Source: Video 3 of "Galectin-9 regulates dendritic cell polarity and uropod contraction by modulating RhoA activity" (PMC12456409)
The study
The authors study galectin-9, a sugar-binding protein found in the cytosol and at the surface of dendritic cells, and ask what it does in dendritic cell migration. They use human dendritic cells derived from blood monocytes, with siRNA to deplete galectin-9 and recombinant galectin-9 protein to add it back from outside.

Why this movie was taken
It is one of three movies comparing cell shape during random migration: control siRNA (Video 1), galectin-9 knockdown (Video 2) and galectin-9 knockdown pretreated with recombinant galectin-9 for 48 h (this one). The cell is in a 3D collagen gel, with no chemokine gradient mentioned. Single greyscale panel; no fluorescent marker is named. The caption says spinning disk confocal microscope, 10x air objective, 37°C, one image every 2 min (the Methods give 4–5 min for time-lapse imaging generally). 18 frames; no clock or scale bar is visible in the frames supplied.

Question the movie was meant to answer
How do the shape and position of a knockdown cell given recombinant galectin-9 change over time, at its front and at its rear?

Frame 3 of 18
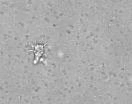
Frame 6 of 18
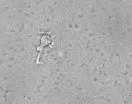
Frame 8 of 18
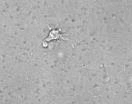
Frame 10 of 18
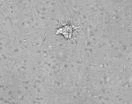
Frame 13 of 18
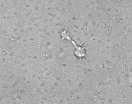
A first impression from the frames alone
Heading stays steady while a tail is held and shifts when it is gone or letting go. Frames: from frame 11 to 14, as the second tail is drawn out, successive body steps keep nearly the same heading. The step at release (14-15) deviates from it. The large turn of the movie falls in frames 9-11, when the rear is short or absent. The first tailed stretch (frames 3-7) also veers only gradually. Inference: a held tail may stabilise polarity, for example by fixing a contractile rear, and losing it may free the cell to choose a new front. A delayed rear would then affect persistence as well as speed, which matters for a galectin-9 rescue. A tail also appears more easily when a cell happens to go straight, so cause is not shown.

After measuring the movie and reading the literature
Straight path while tail is drawn, then turn
This one dendritic cell ran straight while drawing out its second tail and turned as that tail shortened, but across three single-cell movies only 2 of 4 longer tail-holding runs were clearly steady and only 4 of 10 tail releases came with a clear turn, so a rule linking tail and heading is not shown.

The tests that would establish a tail rule, cutting the tail and lagged analysis over many cells, cannot be done here. The ones that could be done came out mostly against it.

A dendritic cell in collagen pushes out a front and periodically pulls in its rear. The first reader proposed that this rescued cell keeps its heading while a tail is held and shifts it when the tail goes.

Its clearest episode is real. From frame 10 to 14 the body keeps its heading to within 7 degrees per step by hand, drawing out a tail of about 37 pixels; as the tail shortens the heading changes by about 50 degrees, by hand and by a semi-automatic tracker, and moving the uncertain frame-14 mark does not remove this. A second large turn, at frames 9-10, has a short or absent rear. The first tailed stretch is too slow to judge.

Counted over three movies, one cell each, the rule fails. Of four longer tail-holding runs, two are steady, one is unclear, and in one (knockdown, frames 11-14) the body slides sideways while the tail tip stays put. Of ten releases, four come with a turn above the cell's median by both methods. Tail length does not follow same-frame turning (rho -0.02). In frame 14, before release, a spike already points the new way. Pooled hand tracking gives less turning in held intervals (29 against 49 degrees, p 0.024), but p reaches 0.29 at other settings, and the tracker gives 32 against 36 (p 0.15), reversing at some settings.

Nor is geometry alone a proven answer. A simulated tail that merely marks past path gives a difference of about 2 degrees and reaches the hand-tracked 20 in only 4-10% of runs. Chance, hand-marking bias and ordinary shape persistence remain, and cannot be separated here. The cause is untested.

The source paper shows these cells as stills in Fig. 5A, which skips the longest-tail frame, and reports uropod duration, elongation, velocities and rear myosin and actin. I found no turning analysis in the passages and figures read. The nearest paper opened says that fibroblasts persist while elongated and reshape when they turn; stable rears are already linked to straight movement in T cells and to resisting reorientation in neutrophil-like cells. What is left as new is whether release itself times the turn, and these movies do not show it.

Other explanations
1) Causal polarity lock, held rear stabilises the front (about 10%). For: rescue 11-14 and the turn at frame 14; knockdown 2-9; passive-tail null rarely gives the hand difference. Against: knockdown 11-14; only 4 of 10 releases with a clear turn; no length relation (rho -0.02); spike before release in frame 14. The paper's fixed images give the knockdown a weak rear (rear/front pMLC about 0.9 against 2.5 in control, Fig. 6C), yet it has the longest steady run, which does not suit a contractile rear as the stabiliser. Needed test, not possible here: cut the tail, or lagged turning in many cells.
2) Front-led turn that then drags the tail off (about 10%). For: frame 14 spike; body bent off tail in frame 7, 2 frames only. Against: order within a step is not readable at minutes per frame.
3) Measurement effect as the whole explanation (about 5%). For: hand and tracker disagree widely, short steps inflate angles. Against: the turn at frame 14 is found by both methods and survives moving the mark.
4) Elastic recoil or collagen guidance: not testable.

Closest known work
Nearest: PMC5980085 (opened at passages): fibroblasts on gels move along the long axis; 'as long as the cells remain elongated, they persistently migrate', and they contract and re-extend at turning points. Same: stretched shape goes with straight path, reshaping with turns. Differs: fibroblasts, 2D, whole-cell elongation.
PMC2808253 (opened at passages): T cells with nocodazole lack a stable uropod 'which could dictate the axis of migration' and turn often. Same: stable rear goes with straight path. Differs: drug, T cells, no tail release.
PMC8595366 (opened at passages): strong myosin II rears of HL60 cells in channels resist reorientation. Differs: optogenetic input, 1D.
PMC7265309 (opened at passages): dendritic cells; Lfc loss elongates cells and impairs retraction and path finding. Differs: no tail-length against turning analysis in passages read.
PMC12456409: source paper.
Left as new: only whether release of a held tail itself times the turn of a dendritic cell in 3D, which these movies do not show.

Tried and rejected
Automatic segmentation put the body centre into the tail in frames 13-14, so hand marks plus an energy-peak tracker were used; the tracker is seeded within 9 px of the hand mark and so not fully independent (rms 1.4-2.3 px). Lag correlations by hand (rho 0.85 at -2, -0.66 at +2) failed with the tracker (-0.29, +0.28); in the control, tail two frames later correlates with turn by both (0.58, p 0.02), one of 15 lag tests per method, not claimed. A strict 'held' rule mislabelled rescue 11-14, so thresholds were scanned. My first draft put the link down mainly to geometry; the passive-tail simulation came out against geometry alone, so that is withdrawn. Marks were not made blind to the hypothesis.

